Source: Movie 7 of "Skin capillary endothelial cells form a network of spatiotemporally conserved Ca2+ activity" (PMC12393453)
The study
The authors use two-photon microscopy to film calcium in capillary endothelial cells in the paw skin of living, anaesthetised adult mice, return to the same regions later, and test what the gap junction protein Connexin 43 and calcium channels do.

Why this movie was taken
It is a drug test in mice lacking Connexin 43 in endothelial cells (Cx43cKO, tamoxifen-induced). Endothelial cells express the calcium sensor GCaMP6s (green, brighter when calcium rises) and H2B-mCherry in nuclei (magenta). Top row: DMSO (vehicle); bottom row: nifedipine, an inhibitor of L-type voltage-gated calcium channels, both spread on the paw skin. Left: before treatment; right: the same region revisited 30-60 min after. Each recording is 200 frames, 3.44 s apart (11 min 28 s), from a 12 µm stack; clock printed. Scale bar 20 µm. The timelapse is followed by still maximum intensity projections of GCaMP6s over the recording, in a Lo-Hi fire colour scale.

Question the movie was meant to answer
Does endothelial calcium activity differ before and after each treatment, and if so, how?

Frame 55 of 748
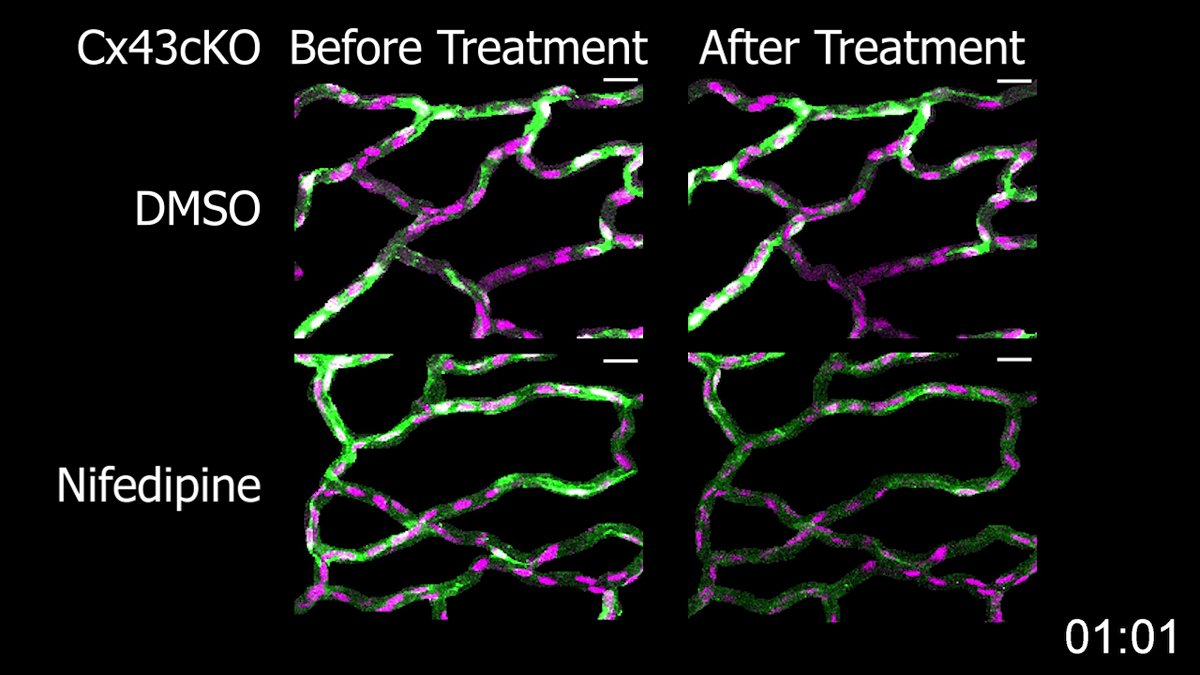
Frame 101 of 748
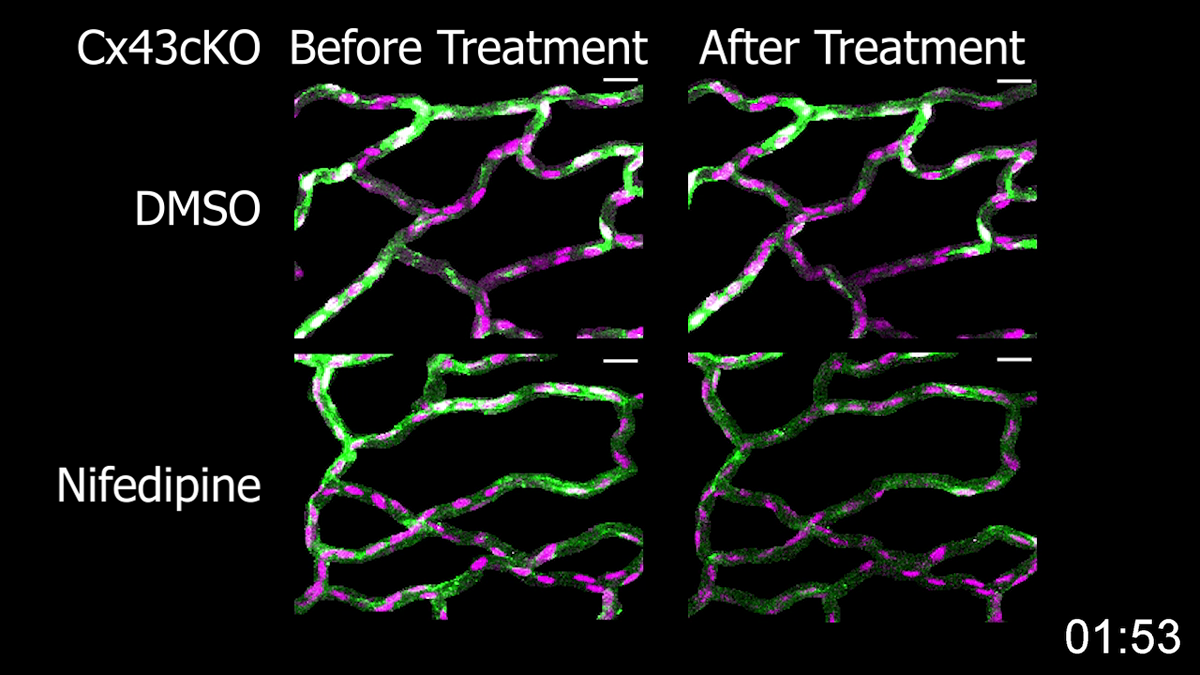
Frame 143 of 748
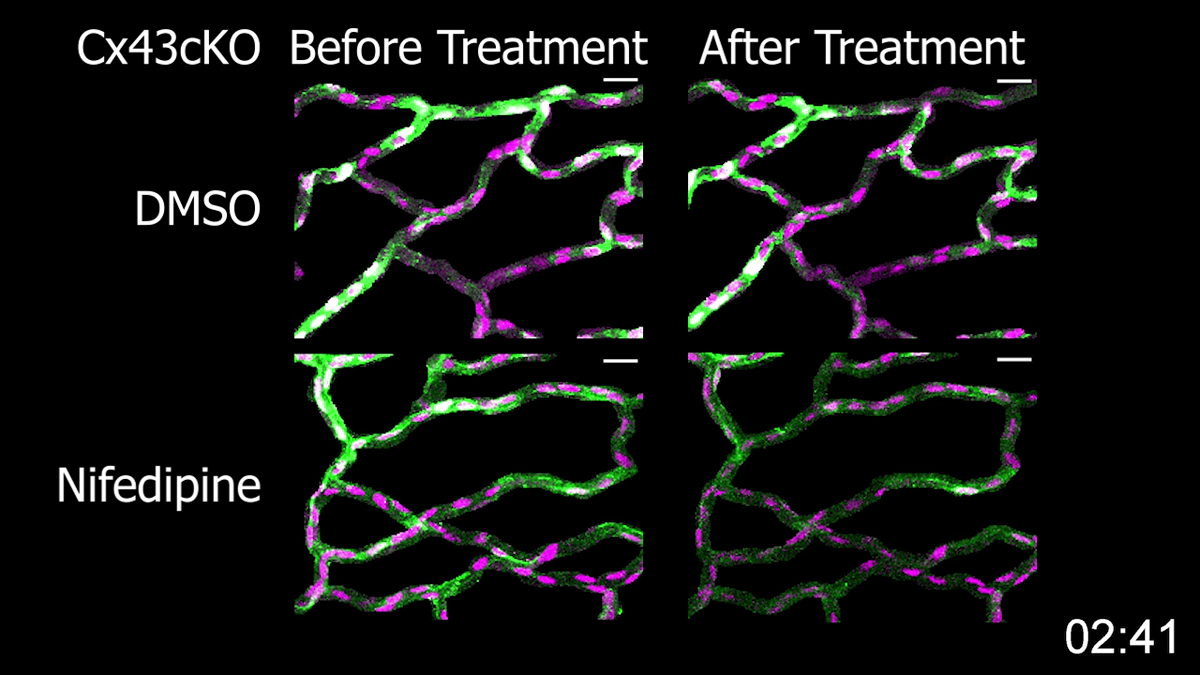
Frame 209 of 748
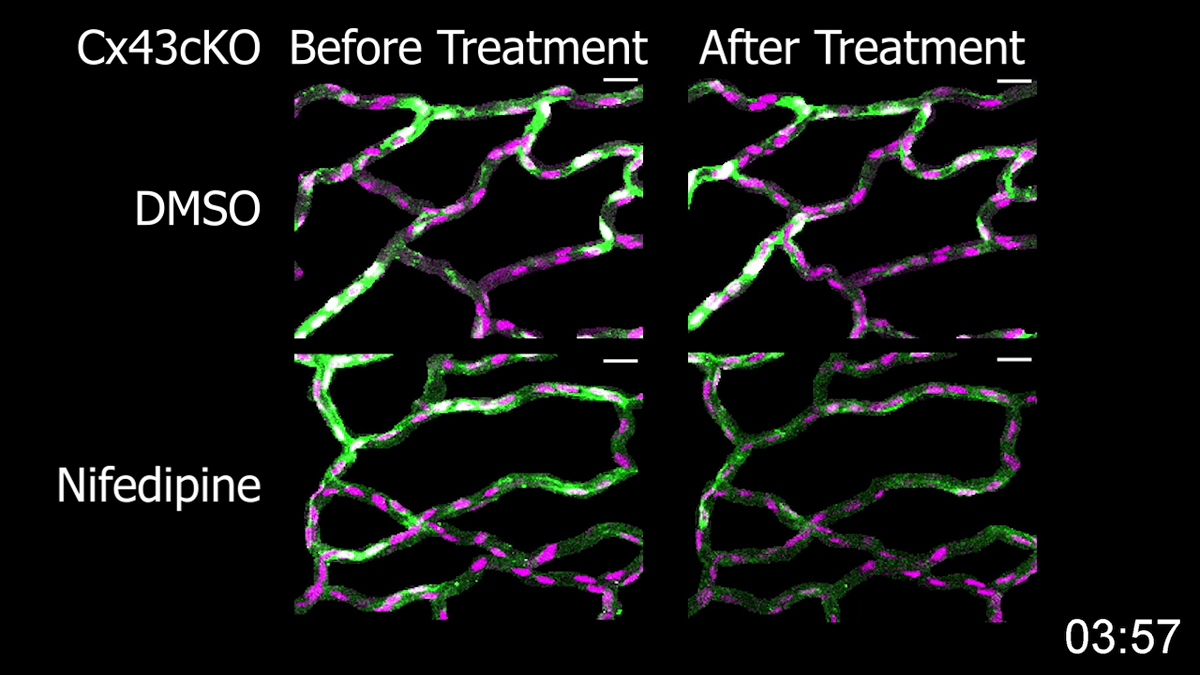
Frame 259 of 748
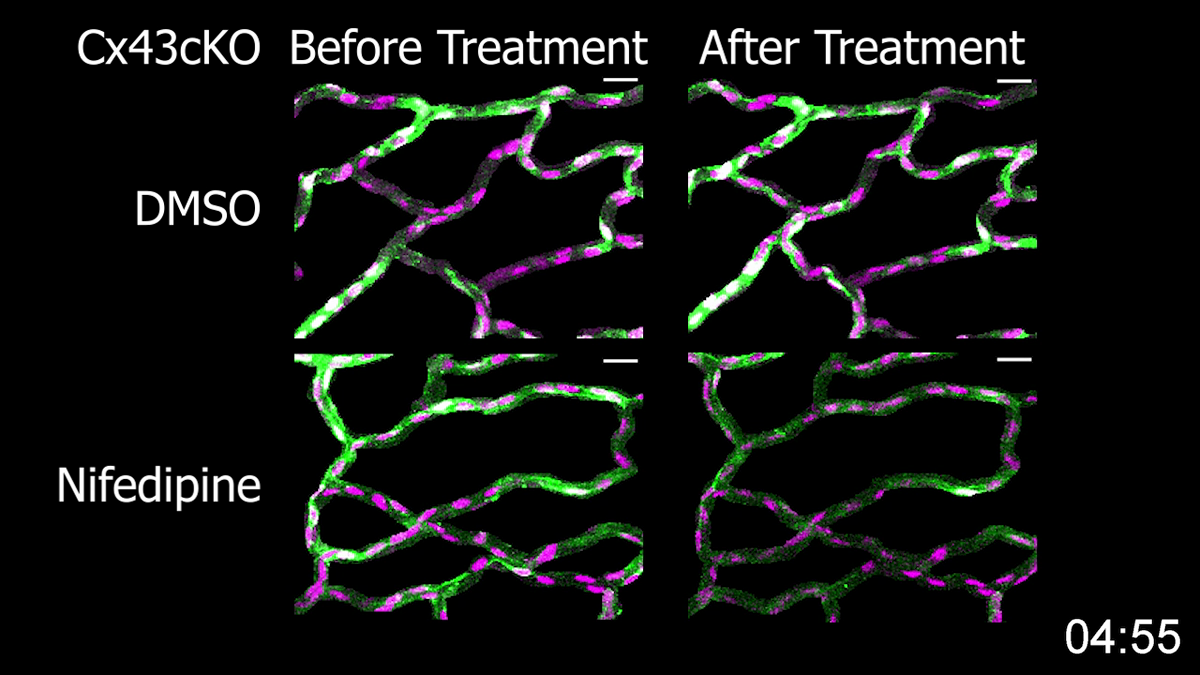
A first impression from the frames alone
A site shifts from isolated spikes to a long plateau within one recording. Seen: this stretch is bright around 00:06-00:20, 01:53, 02:45, 04:14, 04:55, 07:03 and 07:47, with dim periods between. From about 09:00-09:13 the capillary becomes very bright and stays largely high to 11:21. Inference: spiking and sustained elevation may be interchangeable states of the same endothelium, with entry gradually outpacing clearance, rather than two fixed cell types. Caveats: more than one cell may overlap here, and nuclei nearby look sharper later, so the vessel may have moved within the imaged stack.

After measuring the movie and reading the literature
One capillary cell goes from spiking to plateau
In a skin capillary of a mouse lacking Connexin 43, one endothelial calcium domain that had fired brief spikes for about eight minutes jumped to a raised state lasting more than two and a half minutes; the vessel was also drifting into focus, which explains its slow brightening but not this jump.

Tests that could not be run come first: separate z planes, unclipped data and longer recordings are not available, so overlap of two cells in the later plateau, and any mechanism, stay open. One test came out against a wider claim: the search run backwards in time finds nearly as many cases (5 of 886 nuclei) as forwards (8 of 886).

The question is whether one place changed from brief calcium spikes to a long elevation, or merely came into focus. Both happened. The nuclei start blurred and sharpen: mCherry, which should not follow calcium, doubles or triples, mostly in six minutes, while upper-right nuclei fade. Raw GCaMP follows it at r=0.82, so the slow brightening is not evidence of calcium.

The plateau is different. Divided by mCherry in the same nucleus, GCaMP shows bouts of 3-34 s until 7:47, a low period, then a step from 0.34 to 0.85 at 8:46, while mCherry changes 5%. It stays up, with dips, for at least 161 s. The spiking pixels are the ones that stay high, and the first segment has the spike's footprint (r=0.95); later a flanking strip joins, so the brightest period is not purely one source. Neighbours rise 27 s later. Clipping flattens the top.

How common is it? By eye, two clean forward domains in 886 nuclei: this one, and an untreated control cell in Movie 3 that spikes, stays high for about 137 s and returns to spiking while its mCherry falls. Another control nucleus shows plateau first, spikes after. So neither DMSO, Cx43 loss nor focus gain is required. Frequency by genotype cannot be judged from example movies, and ordinary variation in bout length remains a fair rival.

Interchangeable states fit these cells. Entry gradually outpacing clearance does not: onset is abrupt and normalised troughs move oppositely in twin nuclei.

The paper reports persistent cells and changes of class between sessions, and its control rasters already mix long and short events within one recording. What remains new is a depth-checked trace of a sharp change. Oscillatory-to-sustained conversion is known in cultured cells.

The practical point may matter more. Figure 3G shows this capillary dim before DMSO and white after, but it was out of focus before. Persistence was scored above a fixed brightness, with only translational correction described. Normalising to mCherry would show how much of any gain or loss is depth.

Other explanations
1. Focus drift makes the plateau. For: mCherry doubles to triples, green-red r=0.82. Against: drift has levelled off before the step; mCherry +5% across it. About 5% as sole cause; very likely the cause of most earlier raw brightening. 
2. A second, overlapping cell supplies the plateau. For: flanking strip brightens only then; footprint correlation falls to 0.81-0.84; two nuclei lie side by side. Against: spiking pixels stay high throughout; first segment matches at 0.95. About 12% as main cause; very likely an addition. 
3. Spikes fused by 3.44 s sampling and clipping. For: 40% of pixels clip, dips are visible. Against: no return to baseline for about 2 min. Not excluded; it would rename the state, not remove the change. 
4. Ordinary variation of bout length in bursty cells, no separate 'state'. For: forward and reversed searches give similar counts (17 v 14; 8 v 5 of 886), and the paper's own control rasters mix long and short events. Against: 161 s after ten bouts of at most 34 s. About even with a true state change; not separable with one long bout per cell. 
5. DMSO or handling. For: 5 of 62 strict hits are in this recording. Against: a control untreated cell does it. Untestable with one DMSO region.

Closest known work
Nearest: PMC12393453 (opened) and PNAS version PMC13320711 (opened by search). Same cells, sensor, persistent and transient events, class changes between sessions, and mixed-duration rasters (S2A). Left as new: an mCherry-checked trace of a sharp spike-to-plateau change within one recording, and the depth confound at this site. 
PMC4580325 (opened): HeLa/HEK293; density, or H1-receptor overexpression with dose, converts oscillatory to sustained calcium. Same kind of switch, but agonist-driven, between cultures. 
PMC4720519 (opened): zebrafish endothelial oscillations gained and lost in vivo; 'sustained' there means continuing oscillation. 
Abstract only: PMC4873241, PMC4836367. That stronger agonist drive turns oscillation into plateau is established knowledge.

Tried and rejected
Raw green of the whole stretch: follows mCherry. Loose >=60 s search: many hits from bursty cells and controls, and duplicate removal over-counted time points in 598-file movies; replaced by fixed-interval searches on raw GCaMP and on the mCherry ratio with a time-reversed comparison. That comparison went against any general progression from spikes to plateau; before the strict criteria the ratio search gave 39 forward and 23 reversed, inflated by falling mCherry in drifting or bleaching panels. Most strict hits look like bursts by eye. 'Gradual overload' by trough trend: opposite signs in twin nuclei. First script ran out of memory.

